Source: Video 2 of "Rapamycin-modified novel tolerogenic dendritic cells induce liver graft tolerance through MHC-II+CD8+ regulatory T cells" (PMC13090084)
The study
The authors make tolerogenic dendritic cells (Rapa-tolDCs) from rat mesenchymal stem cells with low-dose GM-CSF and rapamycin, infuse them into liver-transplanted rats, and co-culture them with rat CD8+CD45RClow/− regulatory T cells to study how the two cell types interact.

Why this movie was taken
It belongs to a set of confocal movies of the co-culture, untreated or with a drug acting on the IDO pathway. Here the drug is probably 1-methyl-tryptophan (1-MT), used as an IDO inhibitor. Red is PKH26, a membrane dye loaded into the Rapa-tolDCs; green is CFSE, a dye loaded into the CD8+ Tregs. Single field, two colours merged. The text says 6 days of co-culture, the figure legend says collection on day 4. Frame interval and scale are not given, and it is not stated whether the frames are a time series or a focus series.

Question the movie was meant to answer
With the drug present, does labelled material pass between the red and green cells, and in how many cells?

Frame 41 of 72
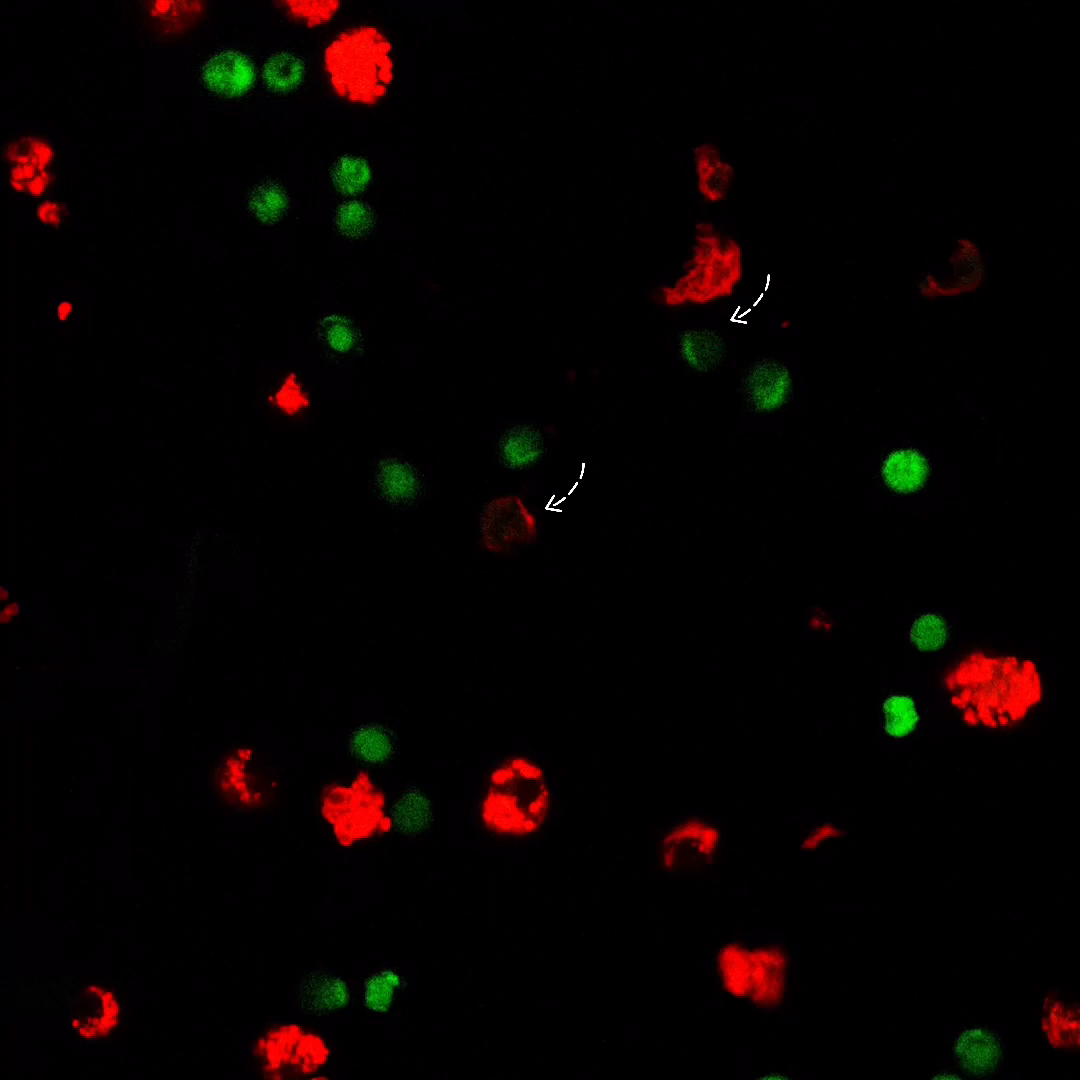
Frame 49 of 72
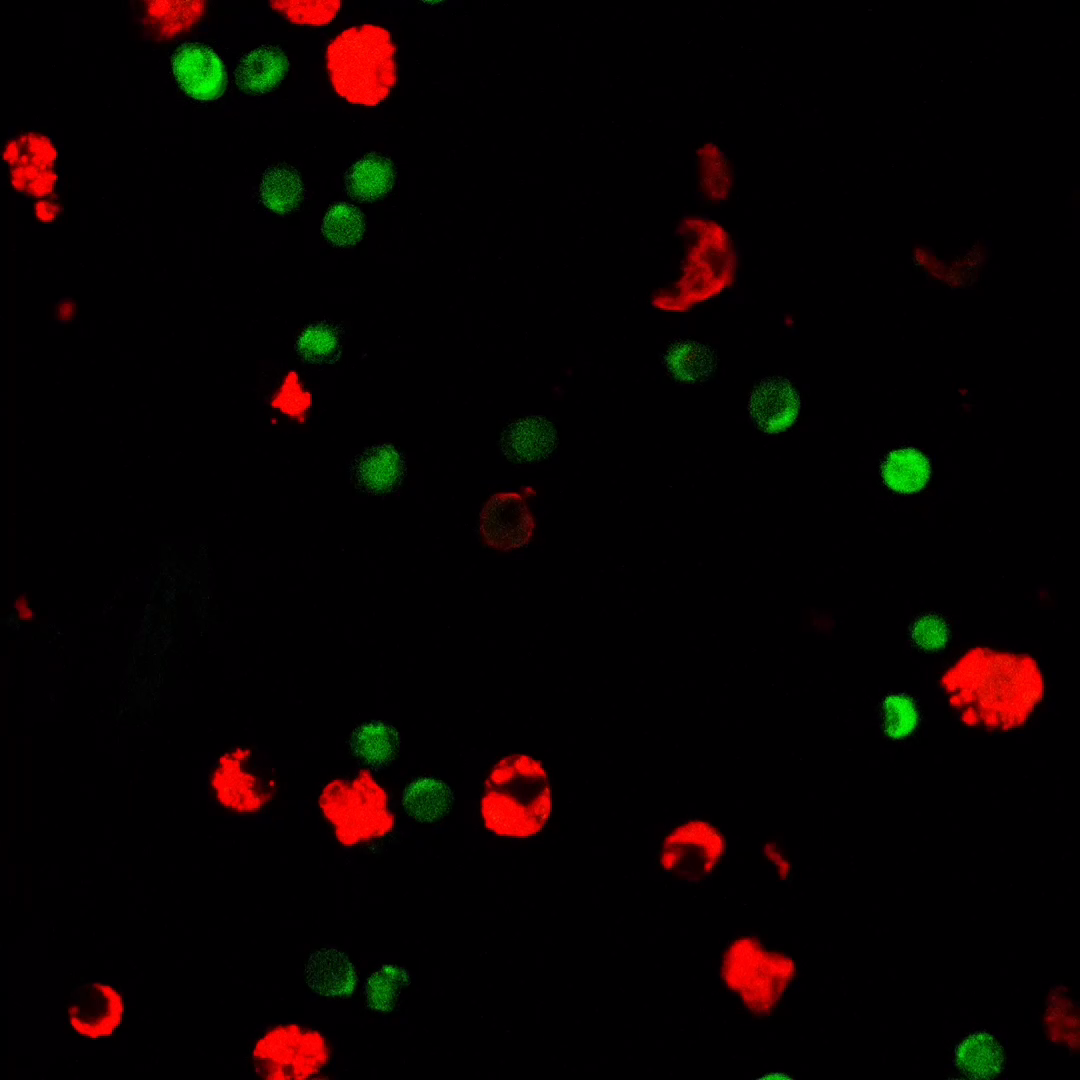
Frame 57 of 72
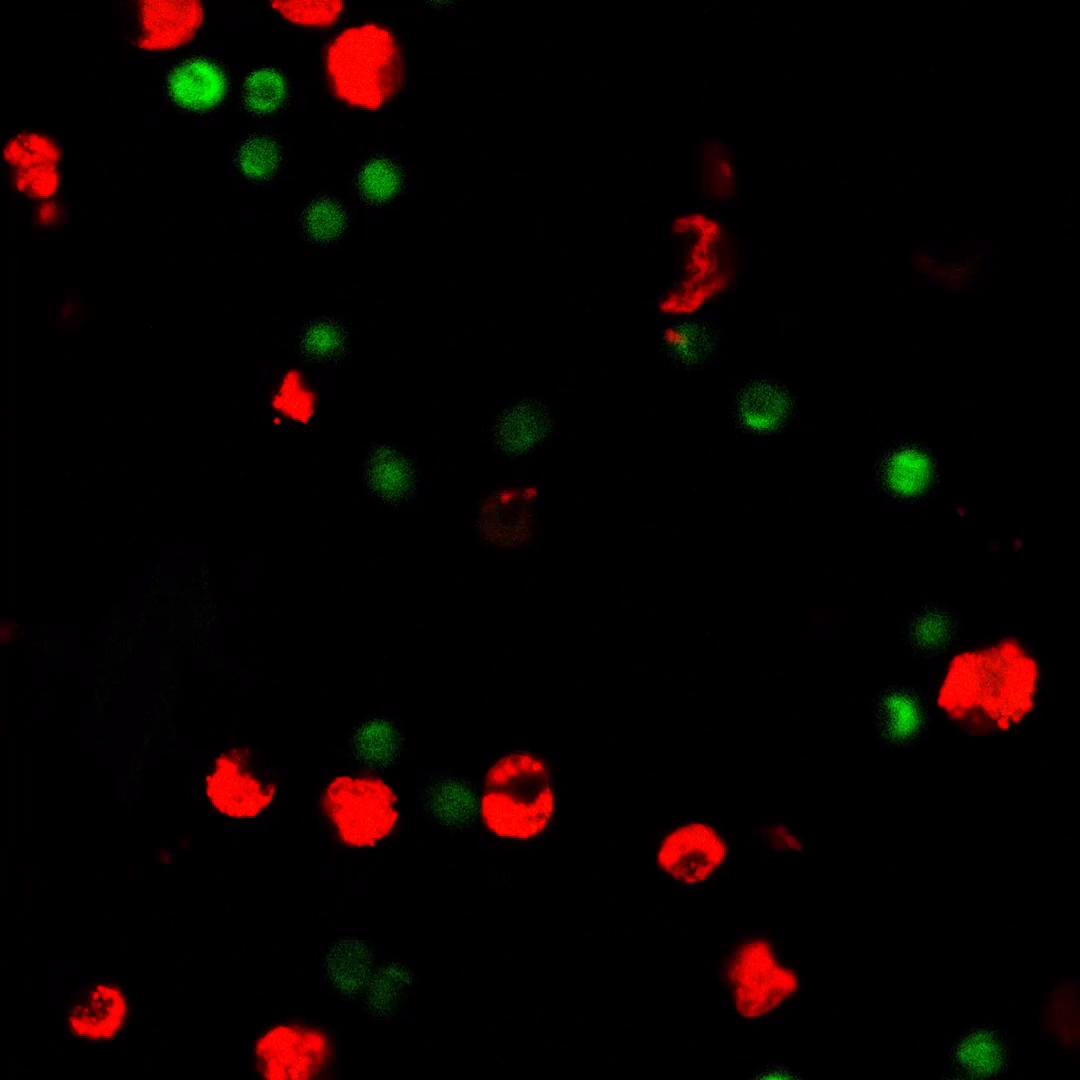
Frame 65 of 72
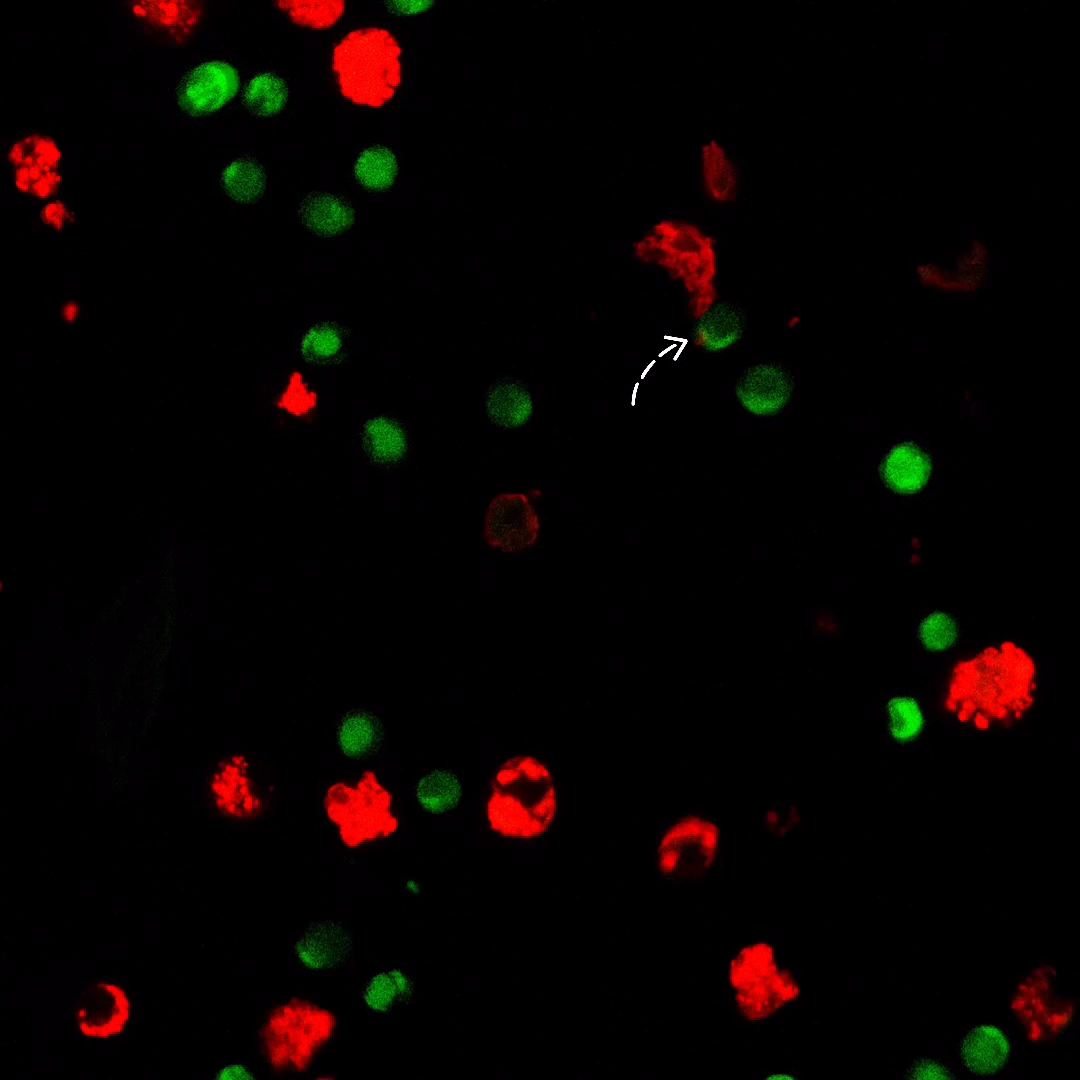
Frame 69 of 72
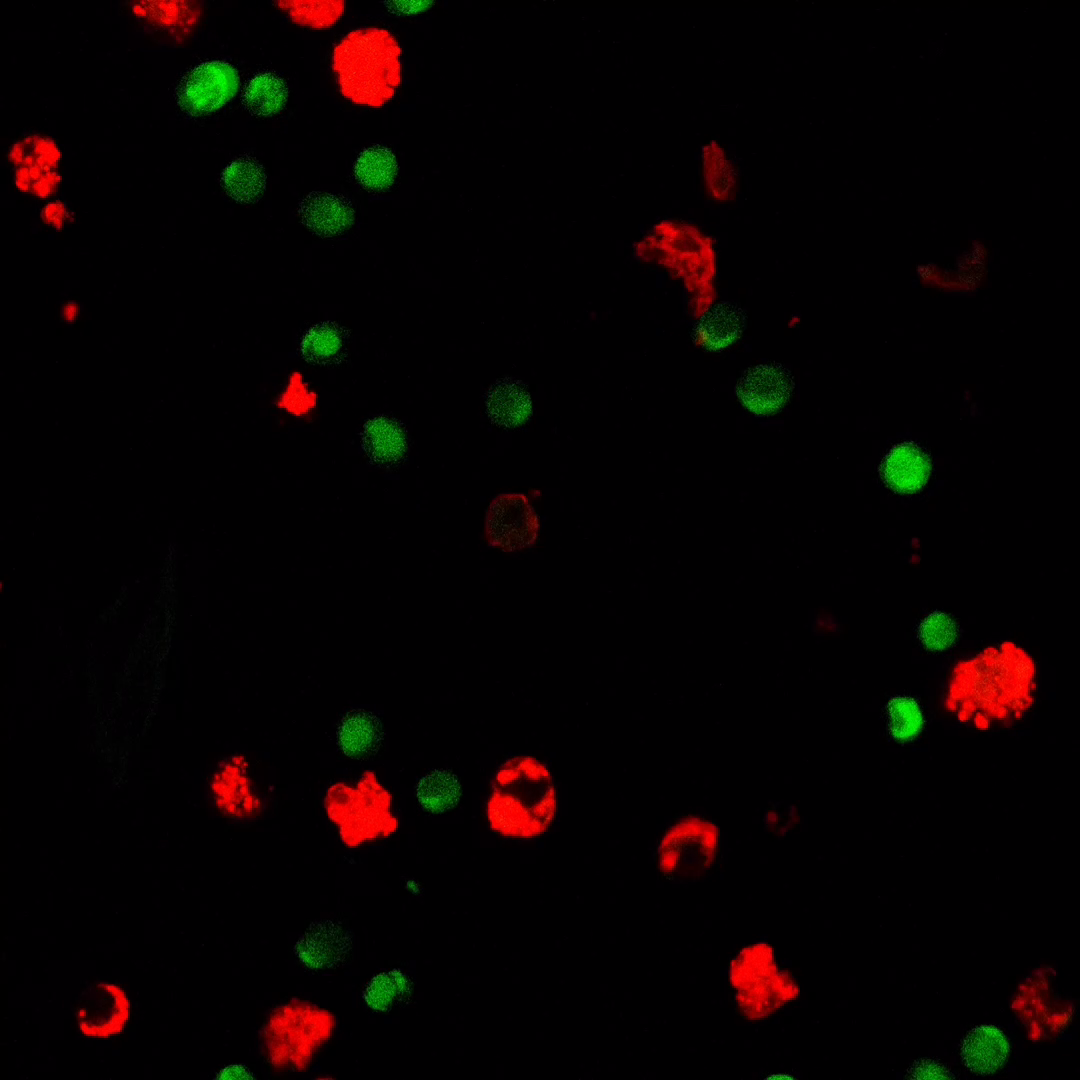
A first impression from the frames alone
The dendritic cell's tapered end swings to the other side and meets the displaced Treg. Seen: in views such as 1, 9 and 49 the curved dendritic cell tapers toward its lower left. At 65-69 its upper body lies farther left and its taper points to the lower right, against the marked Treg. That Treg is itself displaced to the upper right relative to 33 and 57. Other dendritic cells largely keep their positions and shapes. Inference: the dendritic cell repolarised toward the Treg, or a tether or adhesion between them carried the tip along with the crawling Treg. In the reverse time order this would be a detachment. A mechanical link would make a nibbled membrane piece more plausible than a free vesicle. Chance crossing of a moving Treg and a moving process remains possible.

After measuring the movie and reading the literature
Dendritic cell turned whole, not its tip
The curved dendritic cell did not re-aim its tapered end at the T cell: the whole cell turned by about 70 degrees like a solid object, and 4 of 13 measured dendritic cells in this one field turned by 15 degrees or more, equally often with and without a T cell close by.

Cause cannot be settled here: there is one cell pair, two acquisitions, an unknown interval and no certain time direction. What can be settled is the kind of change, and it is a turn of the whole cell, not a swing of its tip.

The file holds nine still images. Frame 25 behaves as the projection of the seven planes shown as 1, 41, 9, 49, 17, 57 and 33; everything it lacks from plane 33 is drawn arrow. Frame 65 does not belong to it and is a second acquisition. Dendritic cells that stay still place frame 65 at the depth of frame 9, so these two can be compared without a focus error.

Turned by 70 degrees, the curved cell of frame 9 matches frame 65 at 0.993, against 0.59 unturned. Its internal dye texture matches at 0.95, and at no more than 0.60 at other tested angles. A dendritic cell reorganising at a T cell contact would be expected to remodel (PMC5404712); this one kept its shape.

Turning is not special to this pair. Four of 13 dendritic cells in the field turn by 15 degrees or more, in both directions, while five are still to within 4 degrees. The turn is well fitted in two of the four (70 and -34 degrees) and less well in the others. Turning occurs in 2 of 7 cells near a Treg and 2 of 6 far from one; two cells with a Treg against them in projection do not turn. The first reader's refuting result, movement with no Treg nearby, is met in kind for this single field.

Some measurements go the other way. The curved cell has the largest turn, ends in contact in the plane, and gains about 43 of its 70 degrees in the interval when the Treg moves right and up. The earlier 26 degrees, during the focus series, occur while the Treg drifts left, against towing, but those fits mix turning with depth and are weaker at the last planes. Thirteen cells are too few to exclude an effect of Treg proximity.

I therefore favour passive turning of a loosely attached cell (about 70%), with a push or pull by the Treg as the main rival (about 24%). The turn gives no support for nibbling over a free vesicle.

The source figures and supplements for this experiment show fragments and counts, not turning. Loose cells moving during confocal imaging is ordinary (PMC6706139). The practical point is that cells moved during acquisition, so overlap in frame 25 mixes positions from different moments.

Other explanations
1) Treg pushes or tows the DC, alone or on top of passive turning (about 24%). For: largest turn of 13, contact at 65, Treg moves ~42 px while the last ~43 deg accrue. Against: 2 of 6 distant DCs turn, two touching DCs do not; early turn is opposite to Treg drift.
2) DC actively repolarises its process (about 3%). Against: rigid match r 0.993, texture 0.95. An actively rotating cell that keeps its shape is not separately excluded.
3) Focus difference alone (about 1%). Against: still DCs match plane 9 at r up to 1.000 with no turn, the curved DC 0.59.
4) Stage or image rotation (<1%). Against: 5 of 13 DCs superimpose with 0-4 deg and ~4-7 px shift.
The reverse time order (detachment) fits the same images and is not excluded under 1 or the best explanation.

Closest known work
Nearest opened: PMC6706139 (passages): suspension cells float freely during confocal imaging unless held under agarose. Same: passive movement of loose immune cells. Different: Jurkat cells, no measured rotation. What is left as new is only a measured in-plane turn of DCs in this field. PMC5404712 (passages): DC cytoskeleton and ICAM-1 polarise at the T cell contact; the active remodelling that a rigid turn does not resemble. PMC13090084 (source, passages): fragment transfer, no DC turning found. PMC13183572 (passages): same cell types, trogocytosis not tested. Not opened, abstract only: PMC4855688 (time-lapse T cell-DC contacts), PMC3443229 (T cell-DC forces, which make towing possible).

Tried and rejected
72-point time course: rejected, nine stills. Focus difference: rejected. Local bending of the taper: rejected by the whole-cell rigid fit. Mask overlap without rotation: could not tell turning from reshaping (best 0.50 for the curved DC), replaced. Link between turning and Treg proximity: none seen, 2 of 7 vs 2 of 6, too few to exclude one. Red fragment: seen by the Treg at (674,337), (674,326) and (701,337) in 57, 33, 65; identity across the gap cannot be shown. Video 3 search: insensitive. Round DCs can return false angles at mismatched planes (e.g. -68 deg at r 0.948 vs 0.941 unturned), so only plane 9 to 65 fits are used for the counts.

